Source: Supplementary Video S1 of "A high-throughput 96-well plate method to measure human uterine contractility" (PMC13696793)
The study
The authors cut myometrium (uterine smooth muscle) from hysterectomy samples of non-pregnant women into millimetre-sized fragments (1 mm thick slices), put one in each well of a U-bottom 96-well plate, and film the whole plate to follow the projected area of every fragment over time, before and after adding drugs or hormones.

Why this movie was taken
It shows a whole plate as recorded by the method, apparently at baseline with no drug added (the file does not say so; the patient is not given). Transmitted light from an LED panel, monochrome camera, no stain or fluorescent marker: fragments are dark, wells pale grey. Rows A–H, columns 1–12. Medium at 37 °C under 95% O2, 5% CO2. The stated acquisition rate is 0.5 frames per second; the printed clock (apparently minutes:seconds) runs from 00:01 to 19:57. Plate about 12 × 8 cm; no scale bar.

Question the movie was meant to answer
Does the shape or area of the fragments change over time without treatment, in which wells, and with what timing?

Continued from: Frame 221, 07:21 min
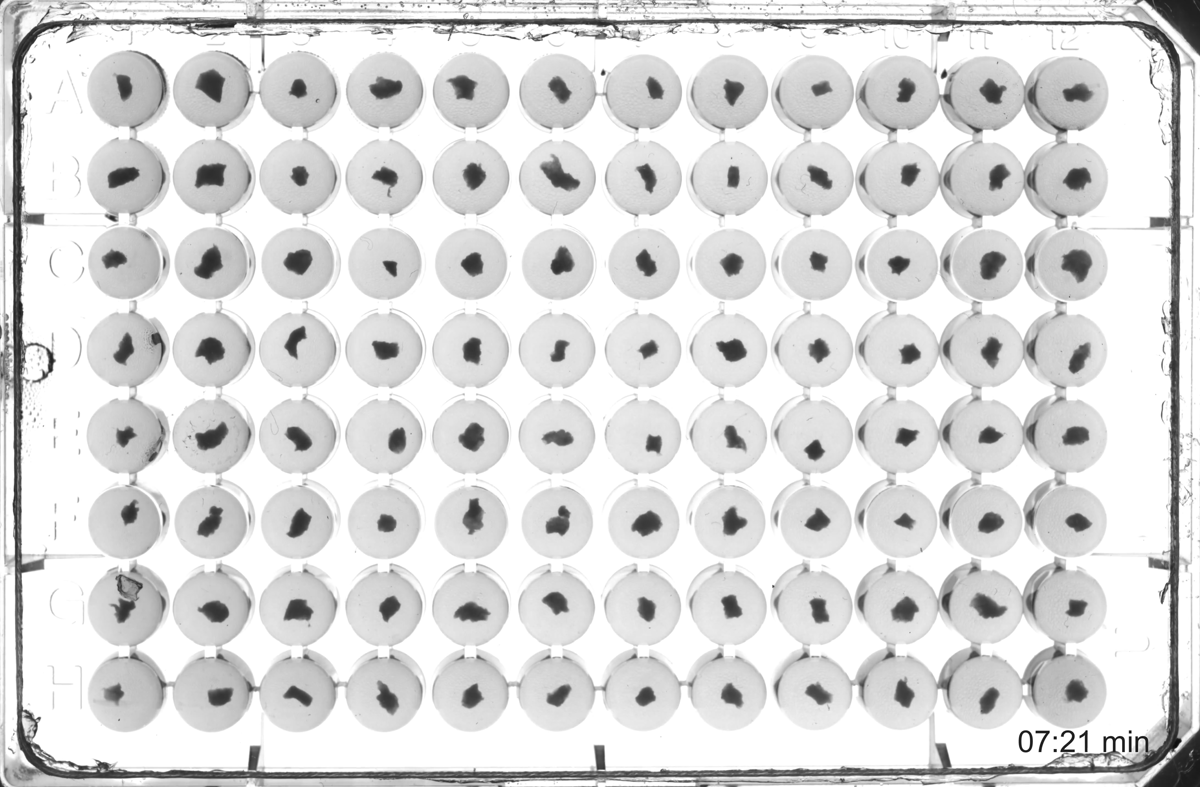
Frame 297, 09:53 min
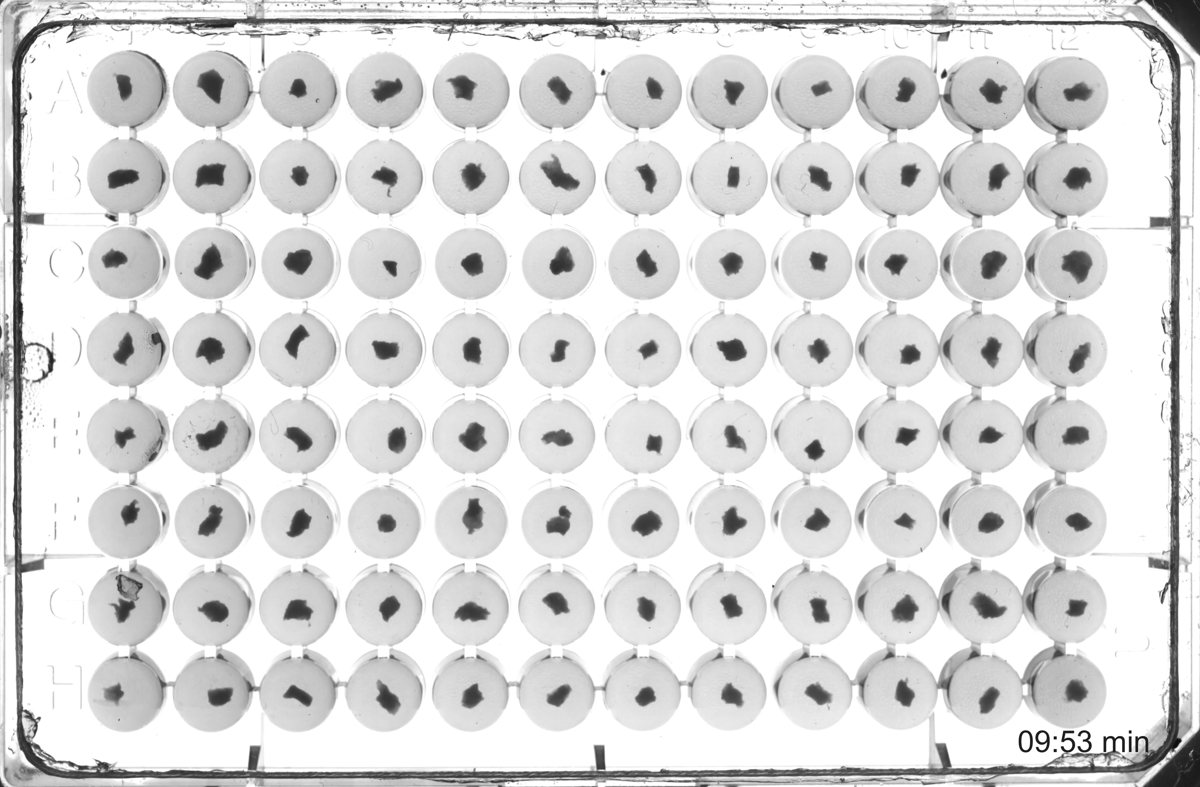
C10 and D3 relax from the shapes they had drawn into by 07:21, and many other fragments pass through a further cycle. C10 opens into a broader, more angular piece, mostly by about 08:11. D3 straightens gradually and is a broad strip by 09:53. As calcium falls and myosin is dephosphorylated, the bundles that bent them let go and the matrix probably recoils.

E8 contracts a fourth time, drawing its tail in from about 09:00 and holding it in near 09:35 before it begins to ease. F8 and E11 pull in near 08:00 and re-expand. B1 quickly flattens again near 08:50, the same rapid move as before, so its flat posture is best read as contraction and its slow tilt as recovery.

A4 also contracts, then shifts abruptly at about 08:00 into a new, narrower posture that it keeps. Contraction probably made it slip in its well. About 60 fragments start a contraction here, without a shared moment.

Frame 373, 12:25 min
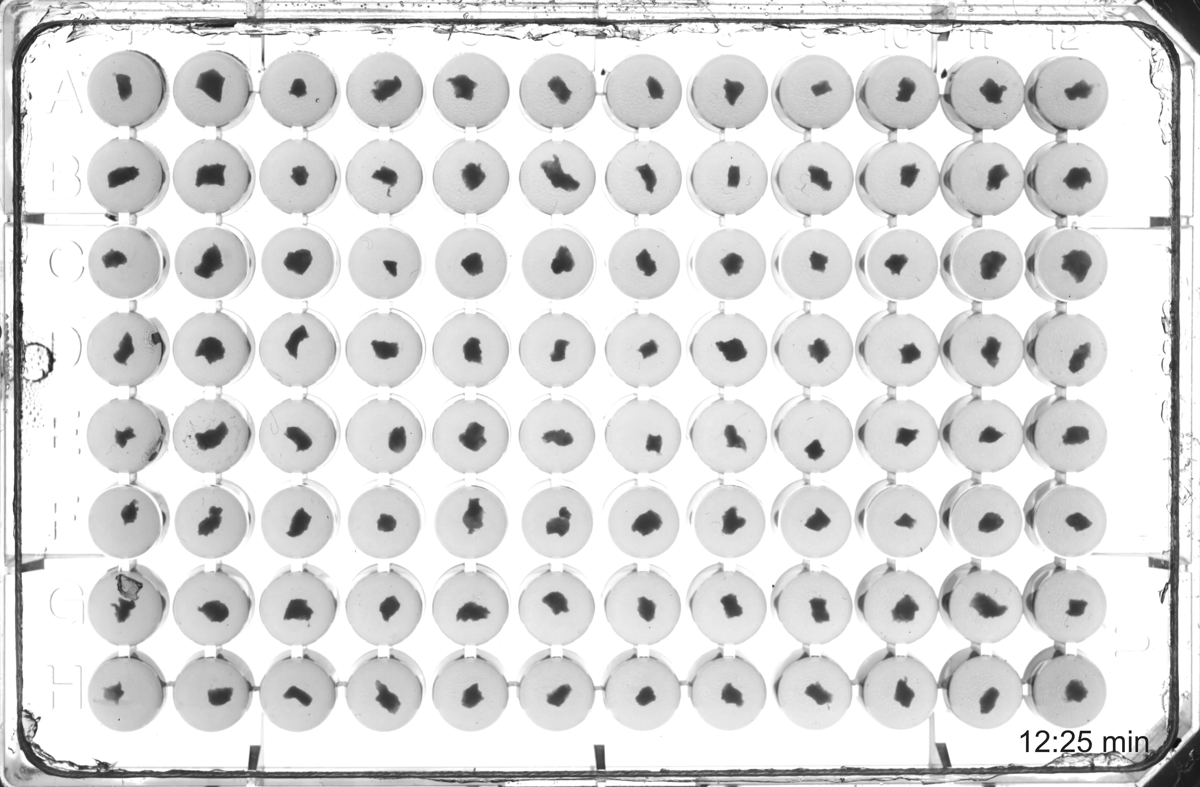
C10, D3, H3 and E8 each contract again, at intervals close to their earlier ones. C10 draws into its compact star from about 10:25, three and a half minutes after its last onset, and is broad again by about 11:35. D3 begins to narrow near 11:15, is curled by 11:57 and starts to ease by 12:25. Returning to nearly the same curl fits repeated shortening of the same off-centre bundles.

H3 bends from about 11:00 and is fully hooked by about 11:39, roughly six minutes after its first bend, so it has a long cycle of its own. E8 tucks its tail from about 11:40 for a fifth time, and F8 and E11 repeat their pulls near the same minute. B1 tilts slowly through most of the interval, as in its earlier recovery.

About two-thirds of the fragments start a contraction here. Some happen to overlap, but their periods differ, so the overlap does not need a shared signal. Regular bursts of excitation with recovery between them would give this pattern.

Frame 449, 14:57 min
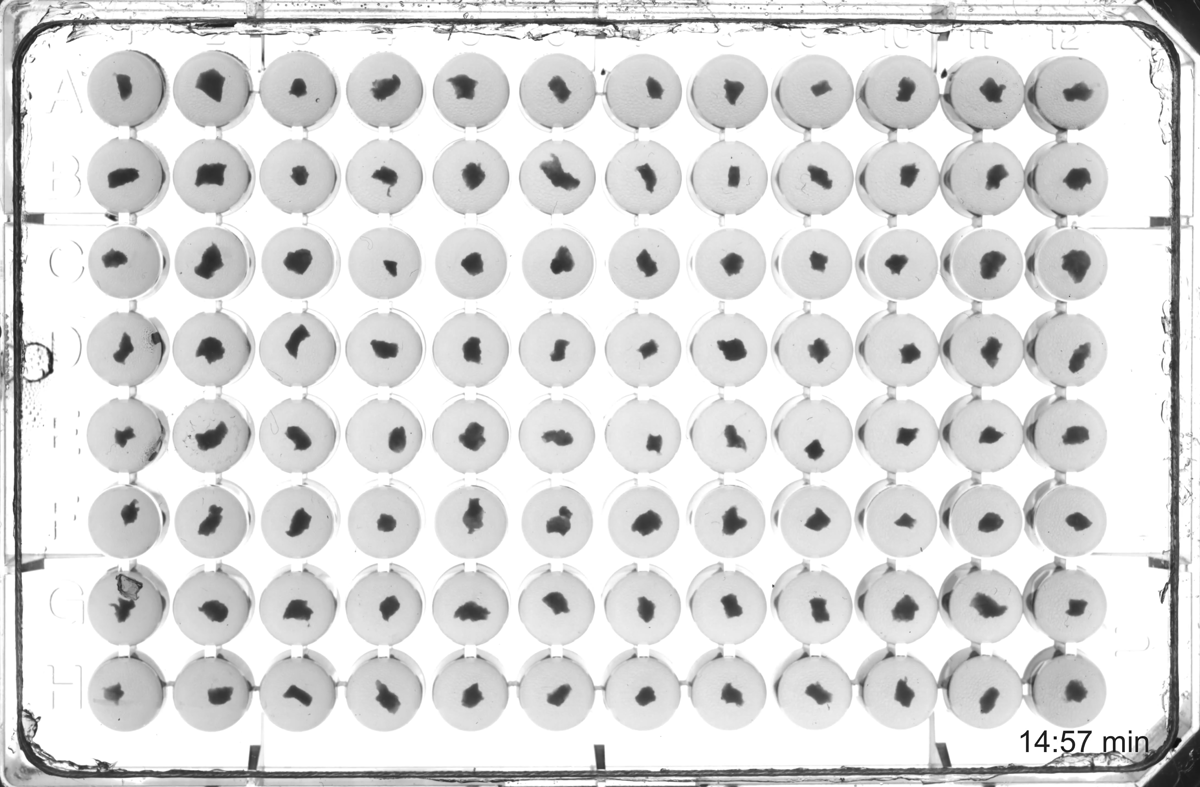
H3 and D3 re-expand while C10 and E8 contract again on schedule. H3's hook opens gradually into a straighter strip, and D3 is broad again by 14:57. Their bundles probably release as calcium falls and myosin is dephosphorylated, letting the matrix recoil.

C10 pulls into its compact star from about 13:40, is smallest near 14:10 and is already reopening by 14:57. This comes a little over three minutes after its previous onset, so its rhythm stays regular. E8 releases its tail, then draws it in again from about 14:10 and is still tucked at 14:57. B1 flattens near 13:20, about four and a half minutes after its last flattening, then starts to tilt back. G11 and G3 also draw in near 13:30.

About two-thirds of the fragments start a contraction in these two and a half minutes. Each keeps close to its own interval, which fits local pacemaking in electrically separate muscle.

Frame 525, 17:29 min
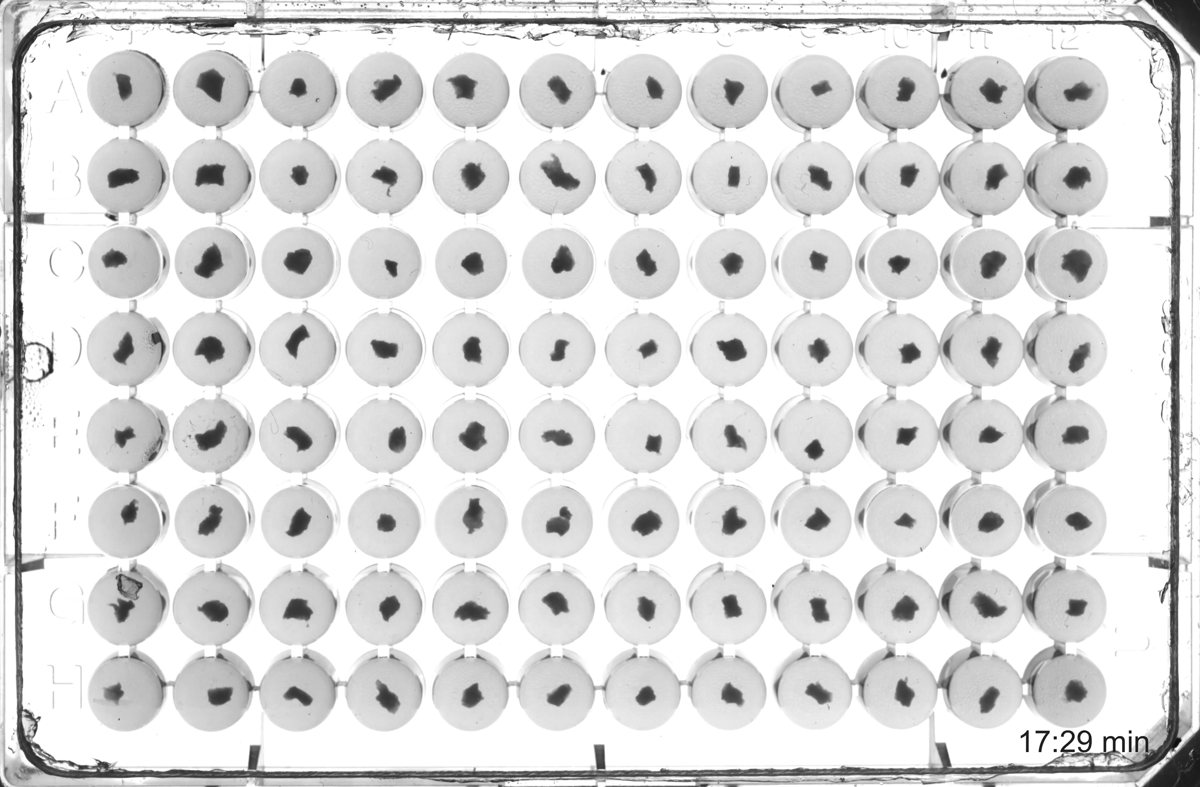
Nearly three-quarters of the fragments start a contraction in this interval, including all the clear cyclers. D3 curls from about 15:45, is most bent near 16:20, then slowly reopens and is about halfway back by 17:29. This third return to a similar shape suggests that the same off-centre bundles shorten each time calcium enters and myosin is phosphorylated. H3 holds its straighter form until about 16:50, then bends into its hook, again about six minutes after its previous bend.

C10 stays broad until about 17:03 and then draws into its compact star, a little under three and a half minutes after its last onset. E8 releases its tail and tucks it again from about 16:40. F8 and E11 pull in near 15:00 to 15:20, and C4 narrows to a wedge near 17:05. E2 curves more from about 16:15, probably contracting too.

B1 tilts slowly, then begins to flatten just before 17:29. The different start times again fit independent pacing.

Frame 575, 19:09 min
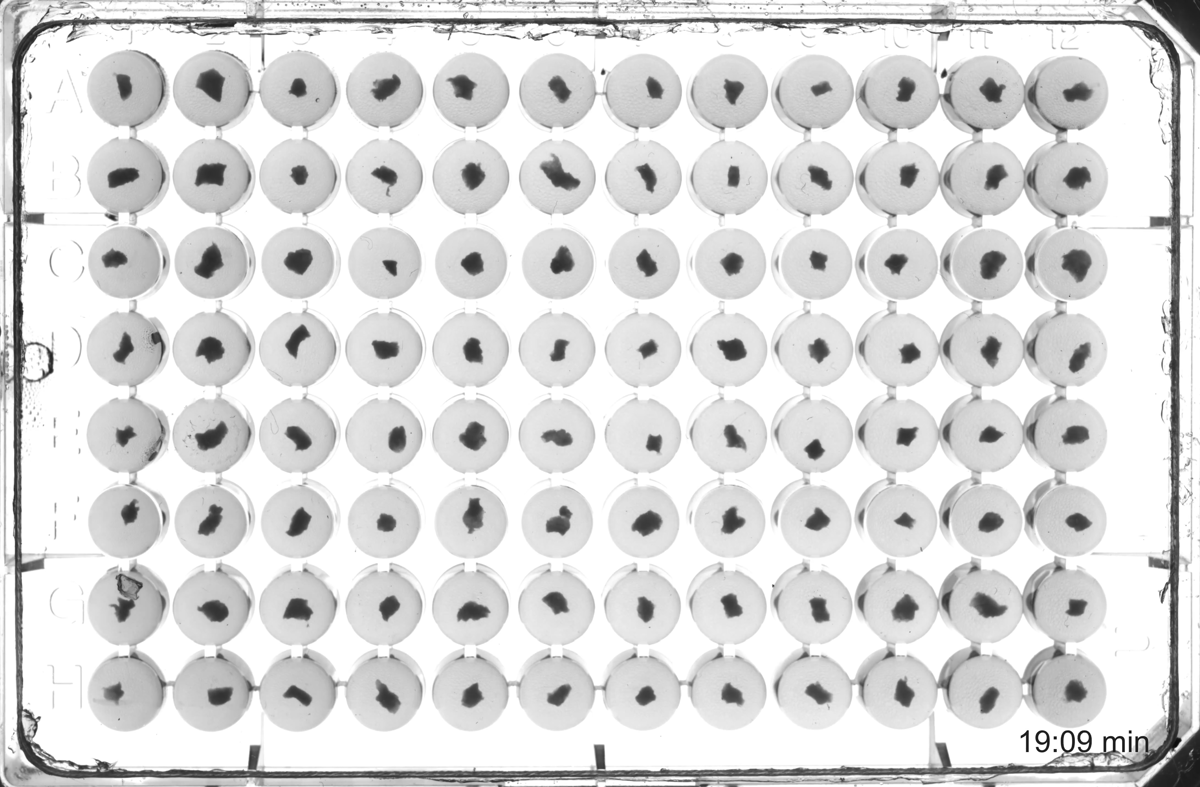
C10, D3 and H3 all relax here, each at its own rate. C10 leaves its flat star soon after 17:29 and is broad and angular by about 18:19. D3 goes on opening from its earlier curl and is a broad strip again by 19:09. H3 opens more slowly, from a hook to a straighter strip. These releases fit muscle in which calcium entry has ended and myosin phosphatase is letting cross-bridges detach, with matrix recoil completing the return over a minute or more.

C4 widens from a narrow wedge to a fuller triangle, its own relaxation. E8 extends its tail, then starts to draw it in again just before 19:09. F8 and E11 contract from about 18:10 to 18:35 and are still drawn in at the end. B1 reaches its flattest posture near 18:00 and then tilts slowly back.

About 40 fragments start a contraction in this interval. Fast shortening and slower recovery now recur in many wells, so the shape changes look like repeated contractions rather than settling.

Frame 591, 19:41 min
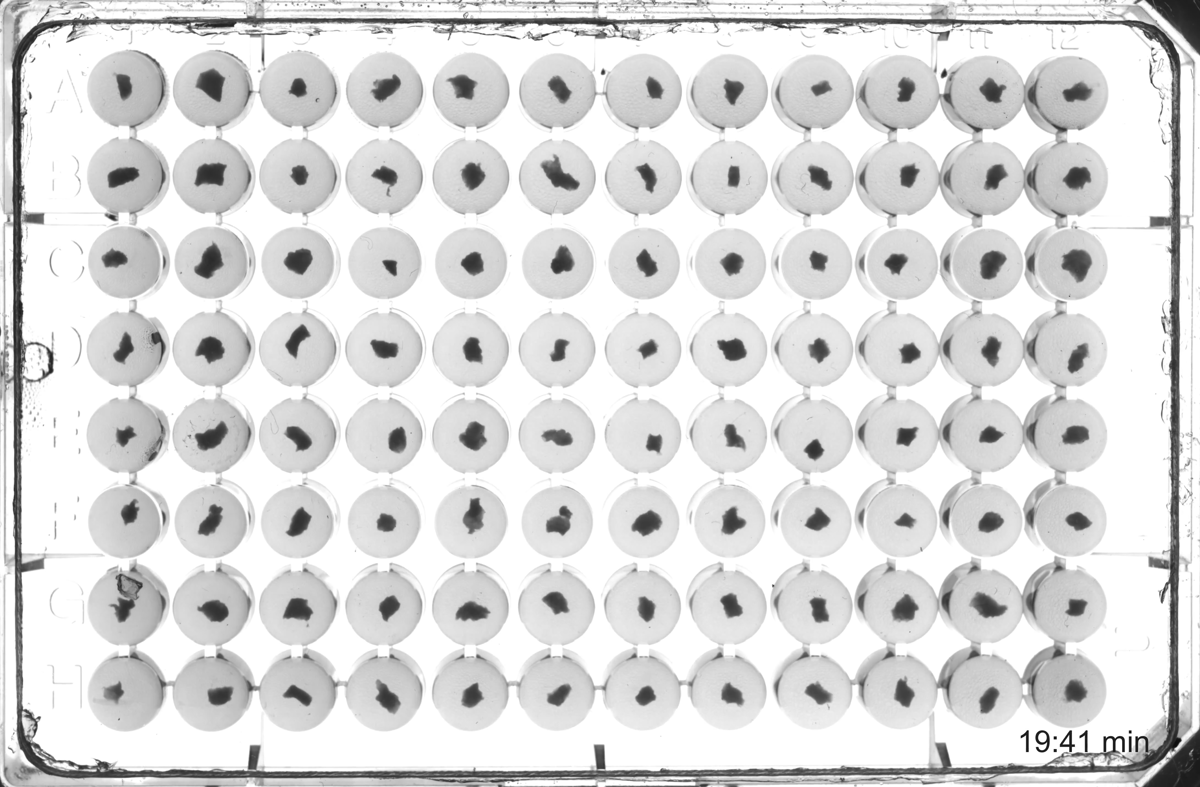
E8 contracts again during these 32 seconds: its body rises upright and its tail is tucked by 19:41, with about 4 to 5% less projected area. This pull comes about two and a half minutes after its previous one. D4 also begins to draw in, F5 and E4 have just started, and D12 and B6 are changing shape.

Other fragments are recovering. F8 regains part of the area it had lost by 19:09, E11 starts to extend, and B1 tilts back toward its relaxed posture. C10 and D3 stay broad, and H3 keeps straightening slowly. In these pieces calcium is probably low and myosin largely dephosphorylated, with matrix recoil still adding a little area.

C4 keeps its fuller triangle. Half a minute catches most fragments between their quick shortening phases, so an outline that looks still here is usually in slow recovery and should not be taken as inactive tissue.

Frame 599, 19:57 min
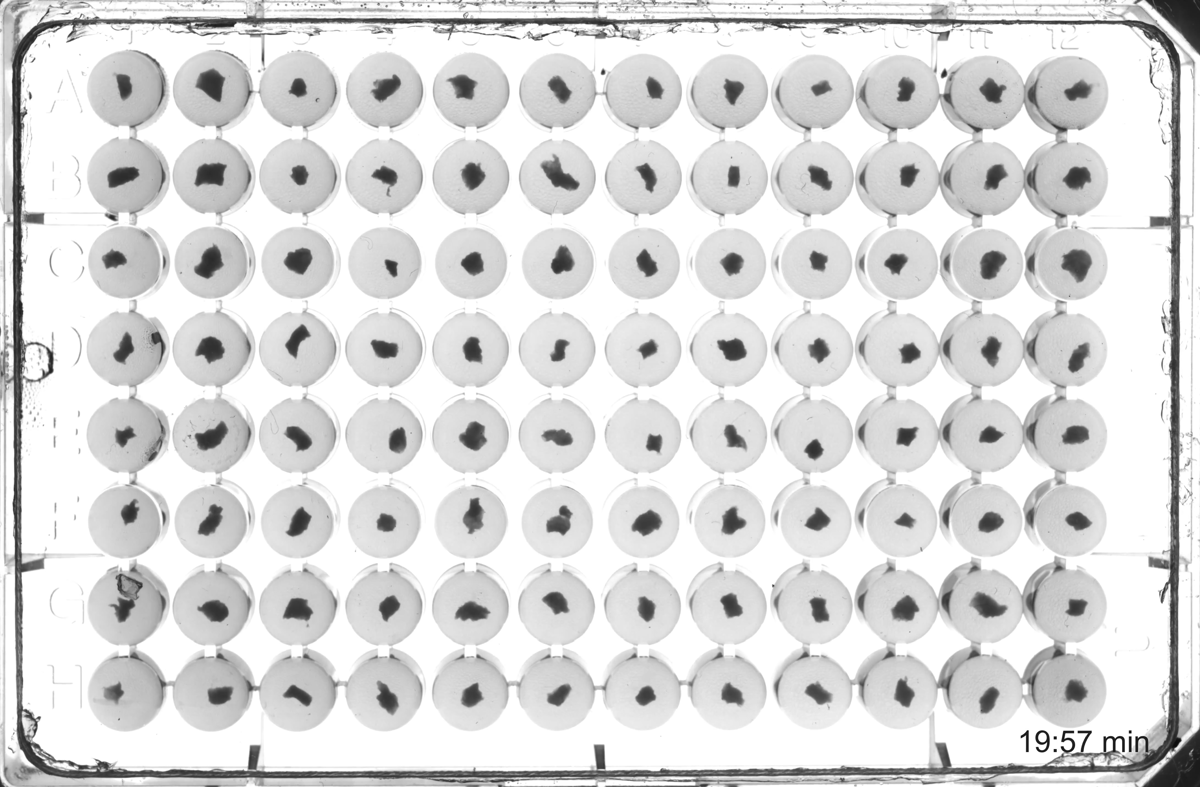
Several fragments contract as the recording ends. C4 draws in from a fuller triangle to a narrow wedge from about 19:46. A12 lifts and loses about 10% of its area, C1 about 5% and H4 about 4%, all starting within a few seconds of 19:43. E4 and E9 also shrink slightly. Fresh calcium entry would explain these quick pulls, although the recording ends before they can re-expand.

E8 is just beginning to release its tail. D3 and C10 stay broad, H3 is nearly straight, and F8 is only partly recovered.

Over twenty minutes every fragment shows repeated shape change, between three and about nine cycles each. Most keep a steady interval of their own, from a little over two minutes (G12, F10) to more than six (G2, A2), and start times scatter across the plate. This fits independent myogenic pacing. The changes are often only a few per cent of area, which is why many pieces look still from moment to moment.

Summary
Each well holds an electrically isolated piece of human myometrium. In this tissue generally, spontaneous action potentials admit calcium, which drives myosin phosphorylation and shortening. Calcium removal and myosin phosphatase then allow relaxation, and in free pieces matrix recoil probably restores the shape. Strips from hysterectomy samples are known to contract spontaneously (PMC539291).

Here all 96 fragments change shape repeatedly, with three to about nine cycles each in twenty minutes. The typical interval is about 3 min 40 s, ranging from about 2 min 20 s (G12, F10) to more than six minutes (A2, G2, H3). Most fragments shorten quickly, reaching half their area loss in about 20 s and the smallest area in about 50 s, then recover half of it in about another minute and creep back until the next pull. Area loss is typically about 5% and reaches about 15% (F1).

E8 draws in its tail about every two and a half minutes from 00:55 to 19:05. C10 starts contracted, then draws in near 03:20, 06:55, 10:25, 13:40 and 17:05. D3 curls near 02:15, 06:45, 11:20 and 15:45, and is open at the end. H3 hooks near 04:50, 11:00 and 16:55. G11 and E11, which look still at a glance, cycle about every three and a half minutes.

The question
The movie answers this well. Shape and area change in every well, reversibly and on a steady schedule in most: in the 80 most regular fragments, successive intervals vary by about 4%. Starts are scattered across the plate as randomly as independent pieces would give, with no plate-wide event. B1, C4 and F8 repeat regularly too, so occasional turning does not explain them.

A4 and C1 also shift to new postures that they keep, probably because contraction made them slip. Cycle times are less certain in A4, B7, E6, F7 and H12, where shape change is small or complex. Outline gives neither force nor calcium, and no untreated status is stated in the file.

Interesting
1. Pieces on one plate keep steady but different periods, and fragment size explains little of the spread. Pacing probably depends on local tissue; the uterus appears to have no single distinct pacemaking region (PMC12076165). Very sure of the rhythm, unsure of the cause. Cut one fragment in two and compare periods, then stain for muscle, telocytes and gap junctions. Nifedipine, an L-type calcium channel blocker, should abolish the cycles.

2. About a dozen fragments enlarge for part of each event, and A1, C6 and D8 enlarge with almost no area loss. Oblique fibres or tilting probably present a wider face. Projected area would then misstate contraction in those wells. Moderately sure. Image the same pieces from the side and score shape as well as area.

3. Intervals shorten slightly, by about 5% across the recording, in 65 of the 80 most regular fragments; E8 goes from about 2 min 44 s to 2 min 28 s. The tissue may still be warming or equilibrating, or excitability may be rising. Moderately sure of the trend, low confidence in the cause. Record for hours with a temperature log.

